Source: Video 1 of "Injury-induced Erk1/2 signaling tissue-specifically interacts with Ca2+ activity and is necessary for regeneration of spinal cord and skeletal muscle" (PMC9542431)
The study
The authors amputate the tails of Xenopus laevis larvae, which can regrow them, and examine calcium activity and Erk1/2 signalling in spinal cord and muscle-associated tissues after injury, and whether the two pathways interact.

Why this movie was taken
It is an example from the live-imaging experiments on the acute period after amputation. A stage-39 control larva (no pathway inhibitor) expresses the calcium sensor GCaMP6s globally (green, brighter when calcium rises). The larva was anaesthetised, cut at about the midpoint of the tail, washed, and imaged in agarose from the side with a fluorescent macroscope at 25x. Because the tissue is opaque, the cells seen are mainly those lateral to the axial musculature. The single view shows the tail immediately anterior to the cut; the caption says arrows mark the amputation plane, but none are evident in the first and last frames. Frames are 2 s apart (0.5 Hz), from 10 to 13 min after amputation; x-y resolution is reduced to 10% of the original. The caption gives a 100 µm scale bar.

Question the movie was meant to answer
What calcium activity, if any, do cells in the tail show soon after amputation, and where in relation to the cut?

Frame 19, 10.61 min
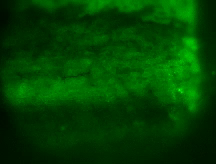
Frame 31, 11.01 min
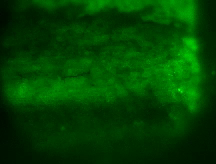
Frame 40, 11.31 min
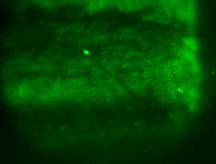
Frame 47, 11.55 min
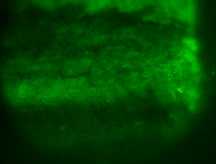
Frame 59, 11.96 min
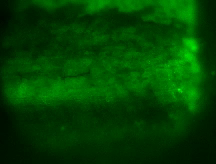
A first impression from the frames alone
Slow, stepwise GCaMP6s gain in two wound-margin patches, then a plateau. Frames: the dorsal patch brightens by about a quarter at its posterior corner in several steps, the patch ventral to it also brightens, the dim gap between them stays, and the gain levels off by about 12.4 min. The field as a whole stays nearly steady, which argues against a lamp change. In close-up the peak brightness also seems to sit more posteroventrally by the end, so a small change in shape is possible although the earlier notes measured no shift in outline. Knowledge: wound-margin cells can hold high calcium and this can precede closure. Inference: a second, minute-scale calcium response restricted to part of the margin and distinct from the brief single-cell transients. Contraction, thickening or focus change could produce the same signal.

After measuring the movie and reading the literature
Stepwise brightening at a tadpole tail wound corner
Between 10 and 12.4 minutes after one tadpole's tail was cut, a single spot about 30-40 µm wide at the wound edge brightened in jumps and stayed bright; calcium is the likelier cause, but tissue thickening during contraction was not ruled out.

First, what is missing: there is no calcium-insensitive reference, no depth information, and only one larva with an acute wound rim. Calcium as the cause therefore cannot be shown here.

What is seen is definite. Ten minutes after its tail was cut, this tadpole has a bright rim at the wound face, absent in what appears to be the same animal before the cut (Fig. 6A). At 1 of 14 segments along that rim, the posterior corner of the dorsal patch, fluorescence climbs by a third, from about 147 to 192 grey levels in the hand-drawn box. It jumps at about frames 12-17, 28-32 and 40-46, each time within about a pixel of the same spot, and levels off by about 12.4 min. The other 13 segments change by -6 to +11%. Lamp and display are steady.

The first reader's account needs correcting. The second patch is a ramp that has not clearly levelled off, the anterior half of the dorsal patch does not brighten, the gap rises 9%, and the outline moves: the dorsal edge shifts about 6 µm and the ventral lobe edge about 4 µm towards each other.

Could motion alone make the spot? In-plane motion could not. A stationary spot growing brighter accounts for 89-94% of each early step; the best shift accounts for 28-47%. The posterior edge seems to jump outward with each step, which at first counts against this, but a motionless brightening spot predicts those jumps almost exactly, and a true shift does not. By frame 34 the corner has made 41% of its rise and the dorsal edge 13% of its movement.

Thickening or curling along the line of sight remains open. It would also give a fixed brightening spot, and the cut face is contracting in these minutes. Summed light around the patch rises 9.8%, but that happens in 1 of 116 control windows and cannot exclude thickening. I put local calcium at about 0.55 for the corner and 0.35 for the second patch. Leaky, dying cells would look the same as signalling ones.

The two other movies show no acute rim, so repetition is untestable. The paper counts brief transients and reports no rim baseline. Its phospho-Erk is strongest at this margin at 20 min, which is only a coincidence of place.

The nearest opened paper shows a wound-triggered calcium wave in Xenopus embryos; in fly epidermis the flash fades within about 15 min. What remains new is a delayed, stepwise, stationary rise at one larval wound spot, not found in a limited search.

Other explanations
1. Thickening or curling of the contracting cut edge (about 0.32 at the corner; at least as likely as calcium for patch 2).
- For: dorsal and ventral margins converge by 1.4 and 0.9 px; the edge gradient at the corner steepens, though a brightening spot would also do that.
- Against: the first two steps precede most of the convergence, and the converging ventral lobe brightens only 2%. Depth is not measured, so this stays open.

2. Focus change (about 0.07).
- For: debris at (168-182,110-120) fades 15%; fin sharpness falls 3.74 to 3.49.
- Against: mid-tail sharpness rises 3.34 to 3.55 and anterior is flat.

3. In-plane sliding of a bright object (about 0.04).
- Against: the best free shift (2.75, 1.75 px) predicts +12% in the core over the whole movie, against +42%.

4. Lamp, encoding or display (<0.02).
- Against: steady field and background; the alternating frame difference is a regular compression pattern.

5. Leaky or dying cut cells filling with calcium: a sub-case of the calcium reading, not separable here.

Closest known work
Nearest: PMC10918254 (opened, passages). Same: wounding Xenopus embryos raises GCaMP6 calcium, spreading as a wave to neighbours and followed by F-actin; it cites earlier calcium elevation bordering wounds. Differs: blastula/gastrula, begins at wounding, travelling wave. What is left as new: one stationary spot in a larval tail rising in steps 10-12.4 min after the cut and staying high.

PMC3629559 (opened, passages). Same: calcium graded from the wound edge in Drosophila epidermis. Differs: instantaneous flash that decays to background in about 830 s.

PMC9542431 (source, opened). Same larva type and sensor, brief transients. Differs: no sustained margin signal described.

PMC12516192 (opened, passages). Same: Xenopus wound lysate/ATP contracts epithelium for about 2 min, which bears on the contraction rival. Differs: no calcium rise at a tail margin in the passages read.

PMC8137141 (opened, passages; bibliography only): lists Tu and Borodinsky 2014, not opened.

PMC3820245 (abstract only): Erk-dependent first phase of Xenopus embryonic wound closure.

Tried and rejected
Two scripts failed and were redone. A shift-plus-gain fit recovered a synthetic shift and gain but left 21-28% residuals at the two patches, so one rigid shift plus gain does not describe them; it also returned dy 1.9 px for the dorsal patch, more than the 1.4 px edge movement, probably because a growing spot biases the fit. Rates of brightening and edge motion correlate weakly: 0.28, best 0.34 with motion ~2 frames later; not evidence of cause. Shared steps in both patches: detrended correlation 0.38; synchrony not claimed. My earlier statement that the posterior edge moves <=0.2 px held only for row 47; rows 44 and 50 move 0.4-0.7 px, and a static brightening spot reproduces this.

